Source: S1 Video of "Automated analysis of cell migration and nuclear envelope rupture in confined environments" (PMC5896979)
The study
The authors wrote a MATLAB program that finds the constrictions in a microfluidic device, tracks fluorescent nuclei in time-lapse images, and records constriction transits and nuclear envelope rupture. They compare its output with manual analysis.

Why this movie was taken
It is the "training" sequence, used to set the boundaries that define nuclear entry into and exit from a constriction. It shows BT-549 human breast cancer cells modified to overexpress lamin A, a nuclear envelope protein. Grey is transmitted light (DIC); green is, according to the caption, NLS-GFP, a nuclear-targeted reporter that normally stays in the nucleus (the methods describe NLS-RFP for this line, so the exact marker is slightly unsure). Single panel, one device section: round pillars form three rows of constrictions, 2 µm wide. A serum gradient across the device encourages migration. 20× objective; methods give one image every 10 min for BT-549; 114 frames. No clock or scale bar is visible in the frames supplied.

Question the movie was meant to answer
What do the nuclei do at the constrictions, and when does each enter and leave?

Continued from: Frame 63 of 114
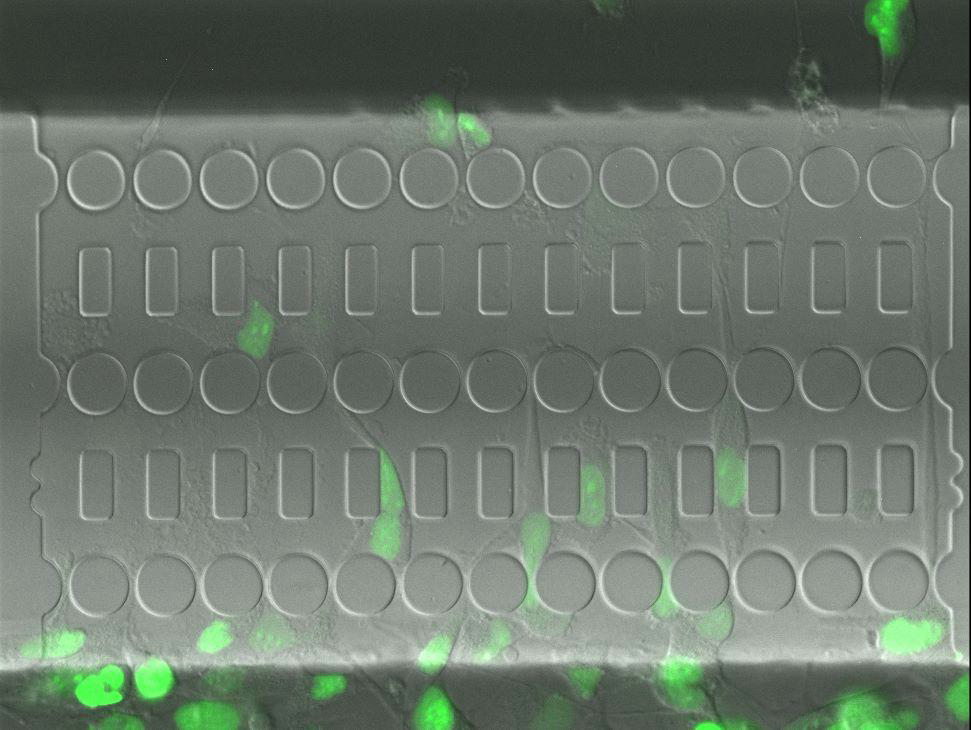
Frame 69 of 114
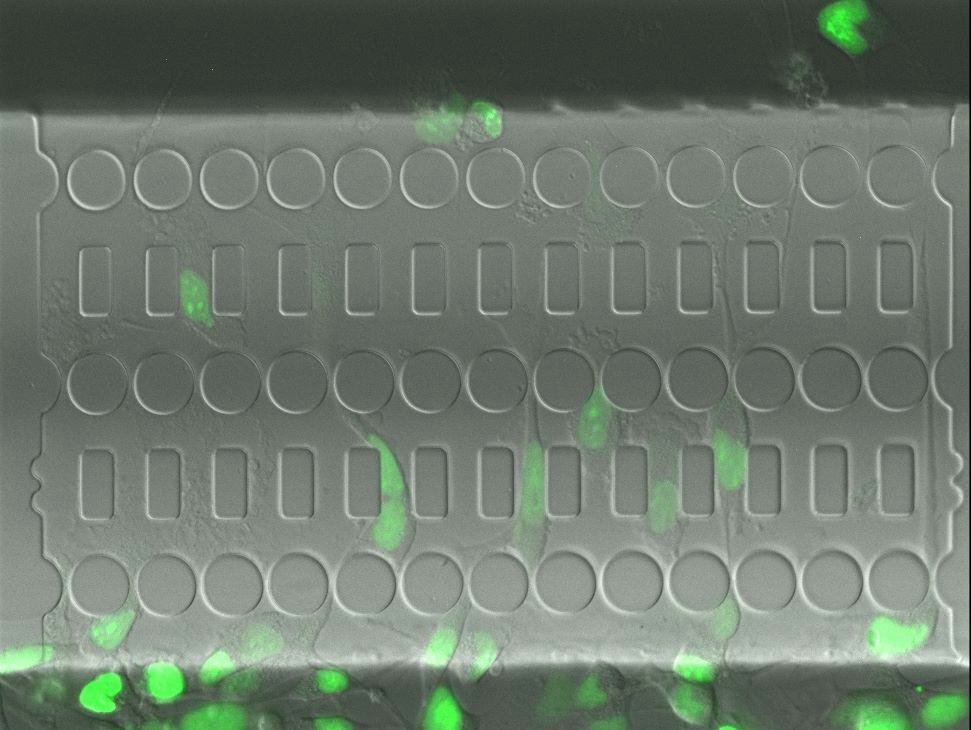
The two first-row laggards now get through, so prolonged wedging can end in passage as well as withdrawal. The teardrop still fills its gap 10 minutes in, then lies mostly beyond it one frame later and rounds into an oval. The former crescent draws its rear through over about 50 minutes, more gradually than its fast neighbours, and stays stretched, probably because front and rear are both still pulling. Its faintly labelled rear cytoplasm shrinks below the gap and follows the nucleus through, which confirms that this signal belongs to the same cell. The nucleus shows no abrupt loss of reporter as it clears, so leakage is not established.

Beyond the second row, one nucleus changes lanes rather than advancing straight: it flattens, moves sideways with its old tip trailing, then turns up between other rectangular pillars. Probably a lateral protrusion took over the pull.

The first fast crosser of the last hour reaches the second row and tapers into a gap, while the tandem pair hardly advances. A seeding-side nucleus approaches the first row as a bright neighbour retreats.

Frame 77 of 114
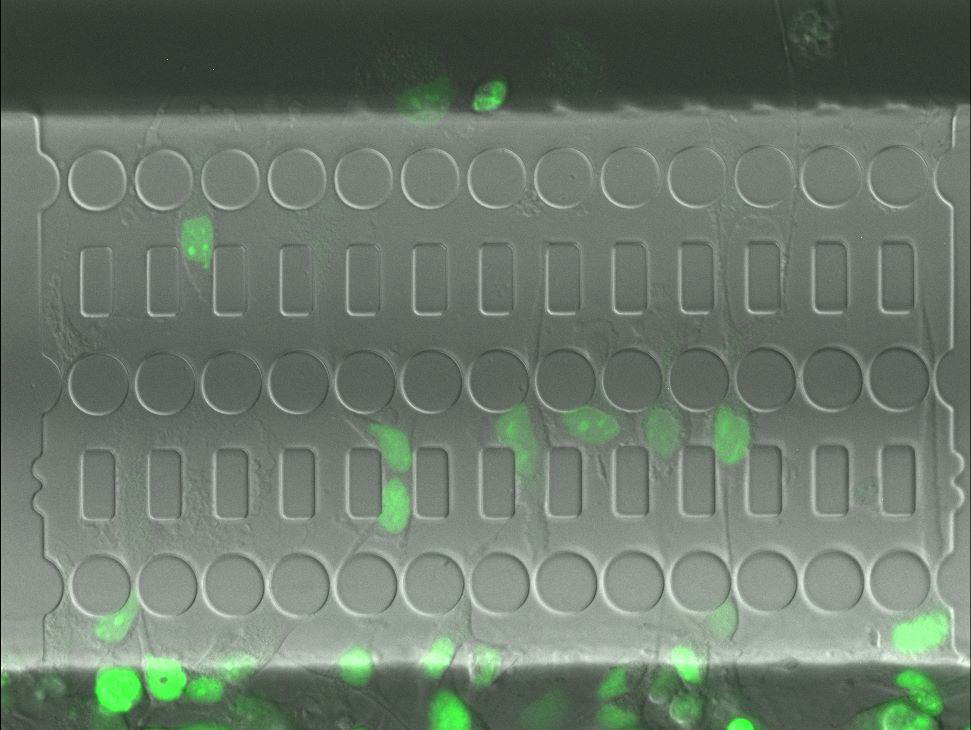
Several nuclei that cleared the first row now gather below the second, but none of them enters over these roughly 80 minutes. Arrival and gap selection are again the slow steps. The first fast crosser keeps its tip in a second-row gap for about 40 minutes, then withdraws it, rounds up and turns sideways beneath a pillar, probably because its leading protrusion lost grip. Two of its neighbours advance and become broad ovals short of the gaps.

The stretched former crescent moves up and shortens, still trailing faint signal, then bends around the corner of a rectangular pillar. Its rear has probably released while the front keeps pulling. The tandem pair separates visibly as the leading nucleus shortens, which confirms two nuclei but not two cells.

In the last chamber, the lane-changing nucleus climbs toward the last row, turns sideways, then realigns. A very faint nucleus there probably crosses into the far channel. At the first row, one bright nucleus repeatedly tapers toward a gap without passing. No clear new rupture is visible.

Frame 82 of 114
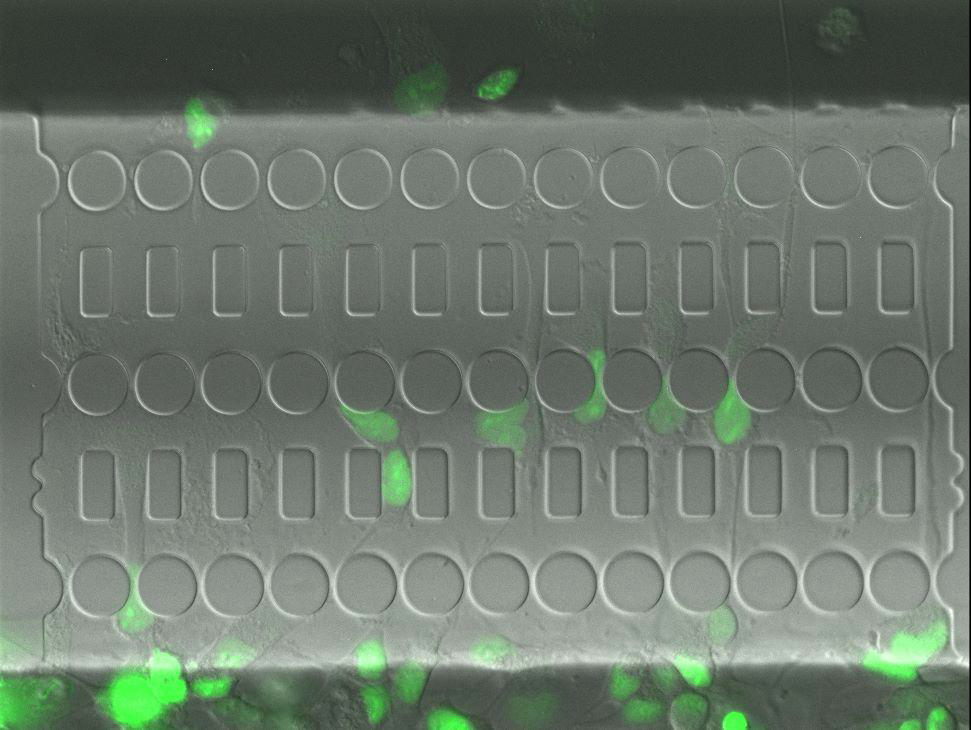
Several nuclei are now being drawn into gaps at once, but only one completes passage. The lane-changing nucleus pushes a tip into the last row 20 minutes in, still has its bulk behind ten minutes later, then has most of it ahead with a thin tail in the neck after another ten, and reaches the far-channel edge by the end. It has now passed all three rows. This again fits resistance falling once most nuclear contents pass the neck; its total reporter signal is unchanged afterwards, so no large leak follows.

At the second row, the sideways nucleus turns one end into a gap and becomes an hourglass, so its earlier withdrawal was only a failed attempt. Two neighbours reshape into teardrops behind granular, faintly fluorescent cytoplasm. Faint signal was already ahead of them, so it does not show new rupture.

The leading tandem nucleus swings under its pillar toward another gap while its follower stays in the lane, then part of the gap between them closes again. Two cells or one long cell would both allow this. The former crescent broadens below its pillar. At the first row, a nucleus centres itself and tapers into its gap.

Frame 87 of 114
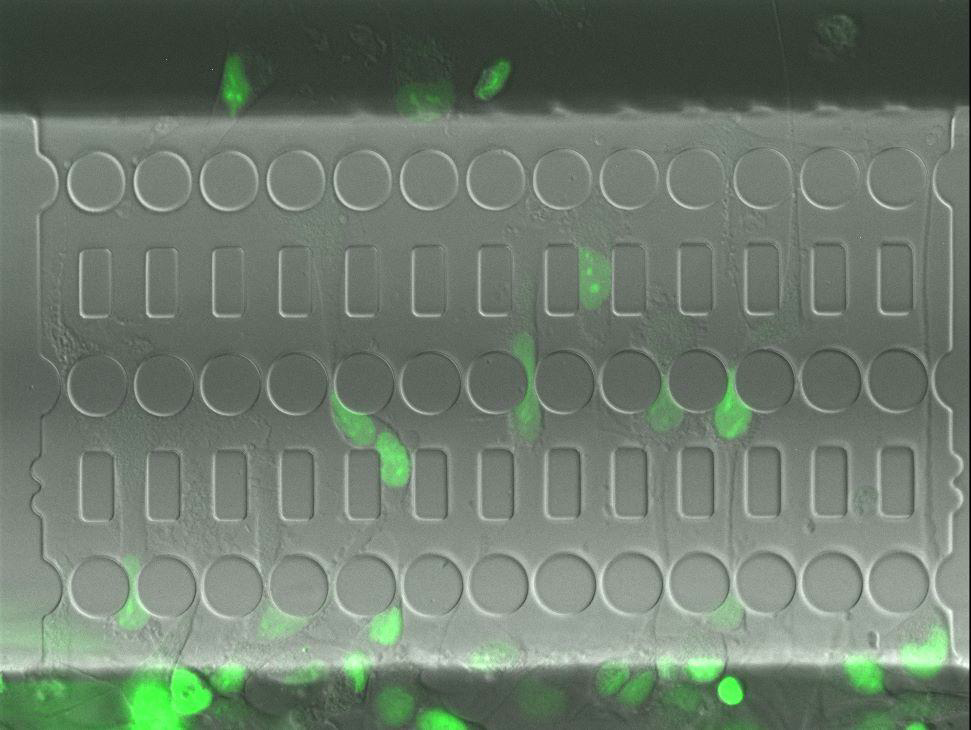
The former crescent, slowest through the first row, now squeezes quickly at the second. It lies broad beneath its pillar for about 20 minutes, slides sideways and points into the neighbouring gap, then becomes a long hourglass within another 20. Its earlier slowness was therefore not simply a fixed property of its nucleus; front pull and rear release probably differed this time. The hourglass ahead of it is clear within one frame, rounds into an oval and advances between the rectangular pillars with its reporter still nuclear.

The two second-row teardrops barely move, so nearby gaps again give very different rates. The tandem follower climbs its lane and tilts around the corner against its leader, which has its tip at a gap. A shared cytoplasm or simple following would both fit.

The lane-changing nucleus moves into the far channel as a spindle. At the first row, the wedged nucleus makes little net progress, while new arrivals come up from the seeding side. No clear new rupture is visible.

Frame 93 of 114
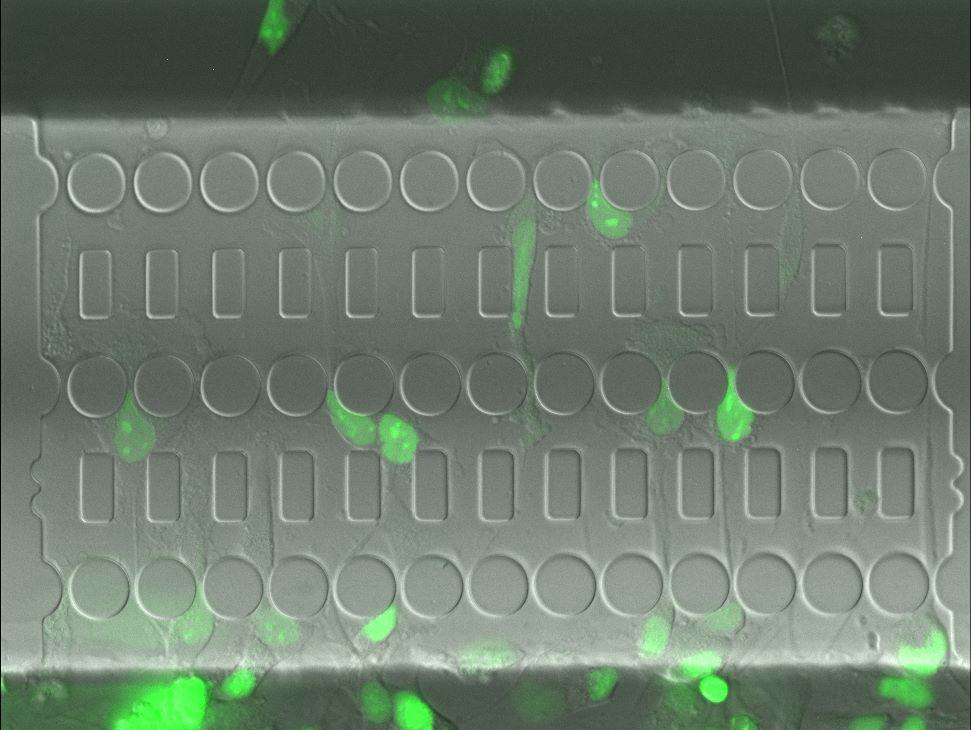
The first-row nucleus that had been wedged now goes from tapering into one gap to probing the next within an hour, showing how fast a cell moves once its nucleus is released. Most of the nucleus is ahead of the neck after 10 minutes and free after 20. It becomes a long oval between the rectangular pillars, broadens, then tapers into a second-row gap, with its reporter and bright internal foci, probably nucleoli, still nuclear.

The former crescent clears the second row over about 30 minutes but does not round up. It stays drawn out like a ribbon, and faint signal lingers behind it in the gap, probably because its rear is still anchored while the front pulls. That signal could be leakage or ordinary cytoplasmic reporter; it trailed this nucleus before.

The oval ahead reaches the last row, turns partly sideways and hooks a tip into a gap. The two second-row teardrops remain stuck for the whole hour, as does the tandem leader, while its follower crowds beside it.

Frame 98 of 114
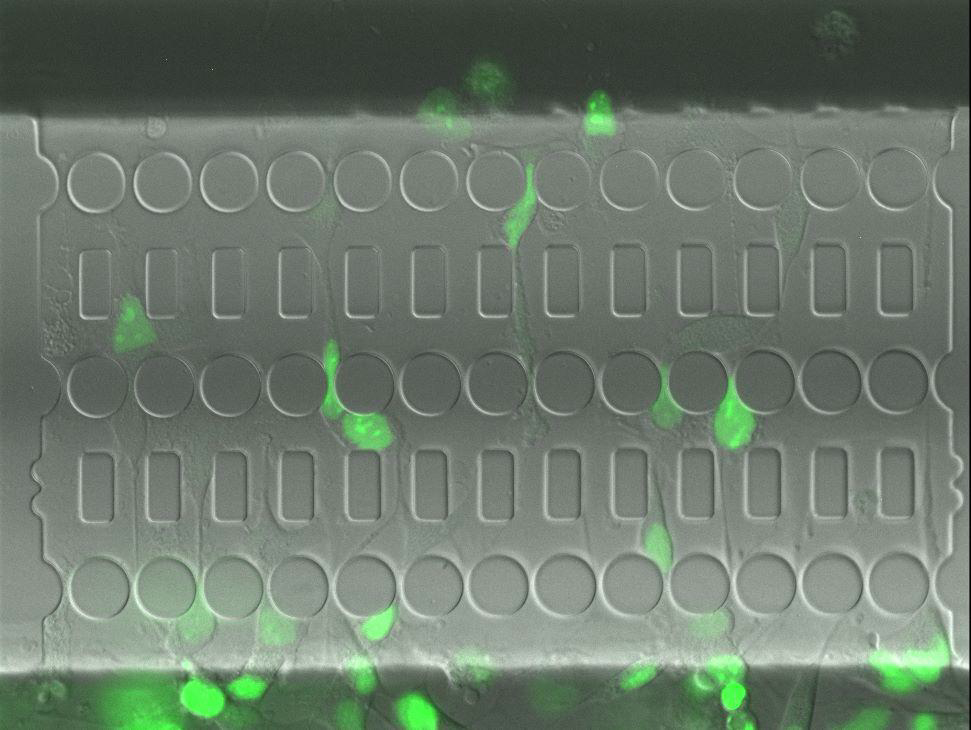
Passage again turns on getting enough of the nucleus through the neck. Three nuclei do so within about 20 minutes each. The first-row newcomer goes from below its gap to a narrow neck to an oval beyond. The hooked nucleus at the last row becomes an hourglass, then emerges at the far-channel edge. The nucleus that recently freed itself at the first row clears the second the same way, so it has made two passages in under two hours. All three keep a compact reporter signal, with no clear spill.

The tandem leader, long stuck, now fills a lobe beyond its gap, and its follower slides in under the pillar behind it. The two second-row teardrops barely move.

The former crescent's nucleus shortens and points into the last row, while a faint process still trails back through the second-row gap. This supports a cell stretched between front pull and an anchored rear. Its dim reporter could be ordinary cytoplasmic signal or leakage.

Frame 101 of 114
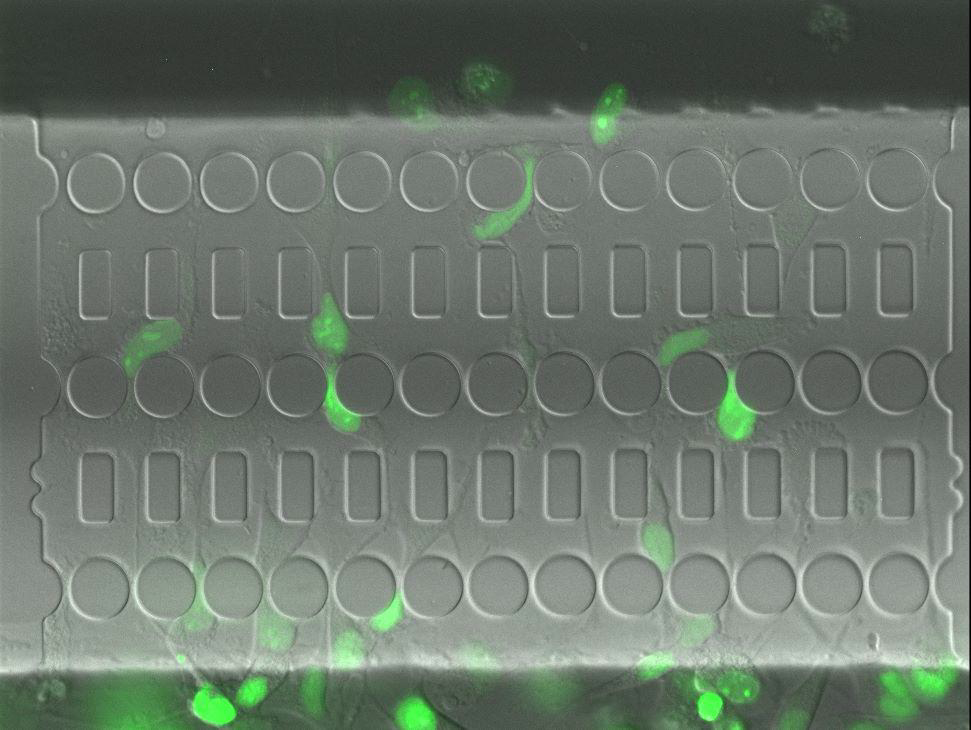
The tandem pair shows again that passage speeds up once enough nucleus is ahead of the neck. The leader goes from an hourglass to nearly clear in about 10 minutes, then broadens, while its follower slides around the pillar and fills the vacated gap with a tapered tip. Shared cytoplasm or simple following would both still fit.

One of the two long-stuck second-row teardrops finally releases: it barely moves for 10 minutes, narrows into the gap by 20, and lies wholly beyond by 30, curled over the pillar behind granular cytoplasm. Its brighter neighbour stays wedged, so neighbouring gaps do not set the rate alone.

Beside the side wall, the nucleus that recently cleared the second row first extends forward, then slides back and turns one end toward the gap, perhaps pulled by a rear attachment. At the last row, the former crescent keeps its tip caught while its rear swings sideways, so front pull is not yet winning. No clear new rupture is visible.

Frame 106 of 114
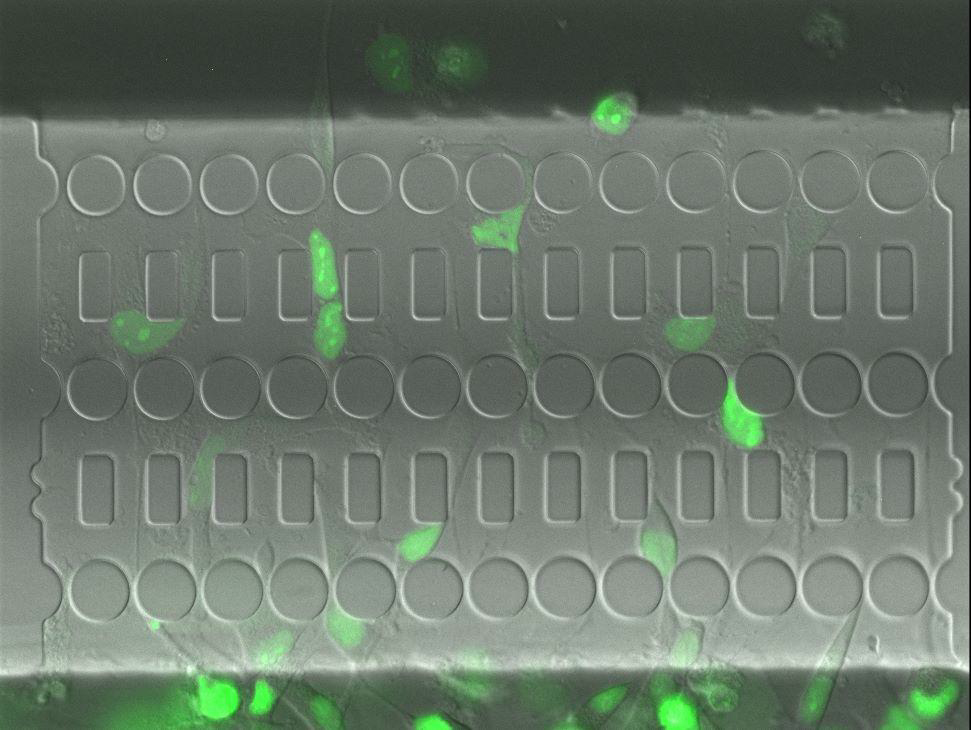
The tandem follower slips through in about 10 to 20 minutes: it is an hourglass one frame in and clear by the next. The two nuclei then stay end to end and move up the lane in the same direction, though the distance between their centres opens by about half as they go. One binucleate cell or a close follower would both fit. Both keep compact reporter with bright foci.

Two first-row nuclei also cross. The brighter goes from its gap mouth through an hourglass to a free, tapered oval within 30 minutes, and a faint neighbour clears its gap and climbs between the rectangular pillars.

The former crescent fails instead. Its nucleus extends farther into the last-row gap, then recoils within one frame into an irregular triangle while its cytoplasm still threads the gap, probably because several adhesions pull it in different directions. The bright second-row teardrop remains wedged.

By the side wall, the nucleus turns from its rear gap toward the lane, then broadens, so the backward pull did not last. The far-channel cell rounds up but keeps its nuclear foci, so envelope breakdown is not evident.

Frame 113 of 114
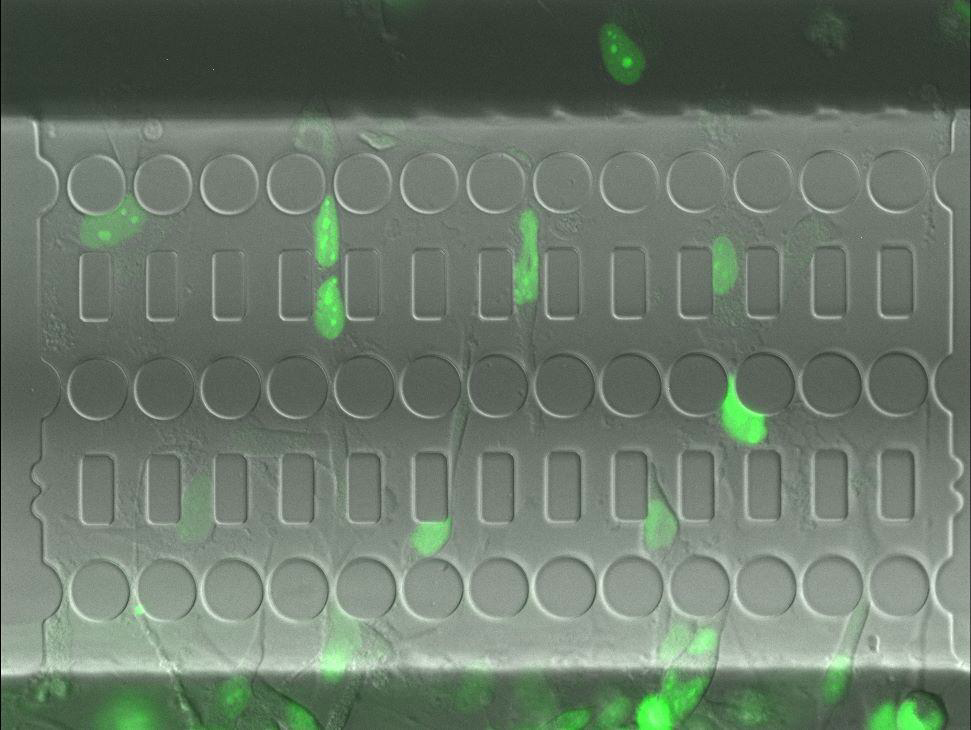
The former crescent loses its tug-of-war at the last row. Its nucleus is drawn into the gap and stretched into a long thread with a bulb behind for about 20 minutes, then lies wholly back between the rectangular pillars within another 20. The process beyond the gap thins away while the rear process still runs through the second row, so front adhesion probably failed before the anchored rear let go. The nucleus stays elongated and creased, without clear new spill.

The tandem nuclei advance together until the leader's tip enters a last-row gap, beyond which cytoplasm fans out. Their spacing stretches by roughly a quarter while the leader pulls ahead, then shortens as it stalls and its follower closes up. That fits a mechanical link, either a shared cytoplasm or two cells in contact. The side-wall nucleus climbs its lane in about 40 minutes and turns an end toward a last-row gap, while the freed second-row teardrop moves up between pillars. Its bright neighbour remains wedged.

The rounded far-channel cell respreads into an oval with intact foci and moves away, arguing against mitosis. Recent first-row crossers make little headway; the faint one slips back.

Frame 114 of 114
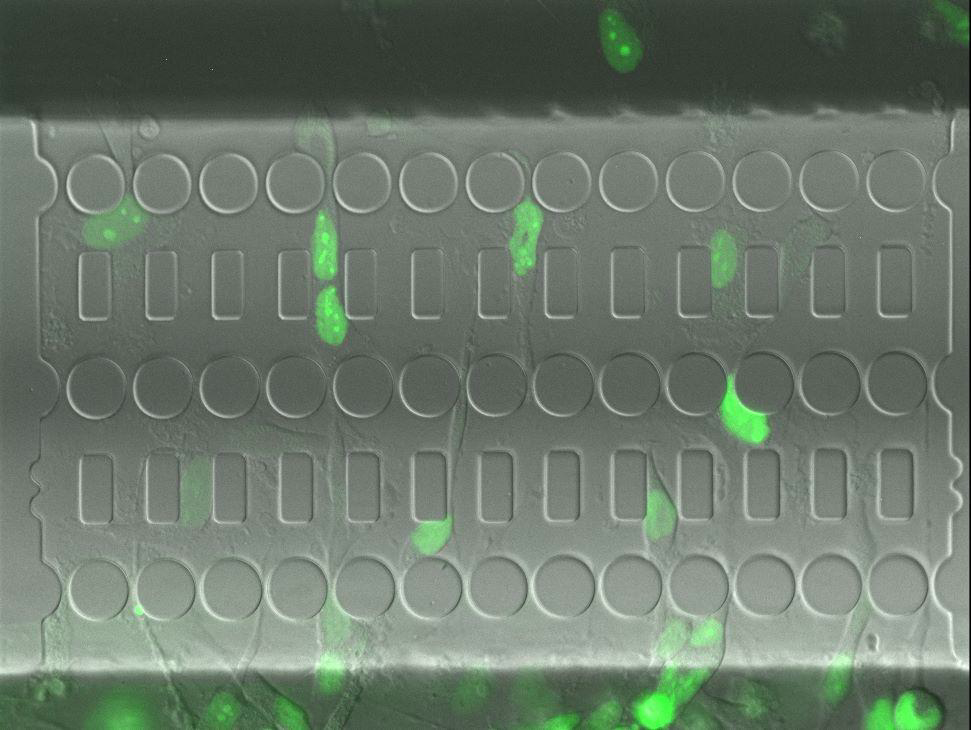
The former crescent's nucleus starts forward again, so its retreat from the last row was a setback rather than a final failure. Within this one frame (about 10 minutes) it shortens and brings its front to the gap mouth, while its rear process still runs back through the second row. I put the retreat down to failed front adhesion; if so, the cell has probably regained some grip ahead. The nucleus is irregular, with a dark crease or hollow that may be a fold in the envelope, but its reporter stays nuclear.

The tandem nuclei slip back together and the leader's tip leaves its gap, so this entry is aborted. The leader moves back farther than its follower, so they are probably coupled but not rigidly, which leaves one cell or two open. The faint nucleus beyond the first row narrows and edges up its lane, while the bright second-row teardrop remains wedged.

The movie thus ends with nuclei still waiting: gap choice and entry are usually slow, release is often quick, and wedged nuclei can pass or withdraw. No rupture was clearly established.

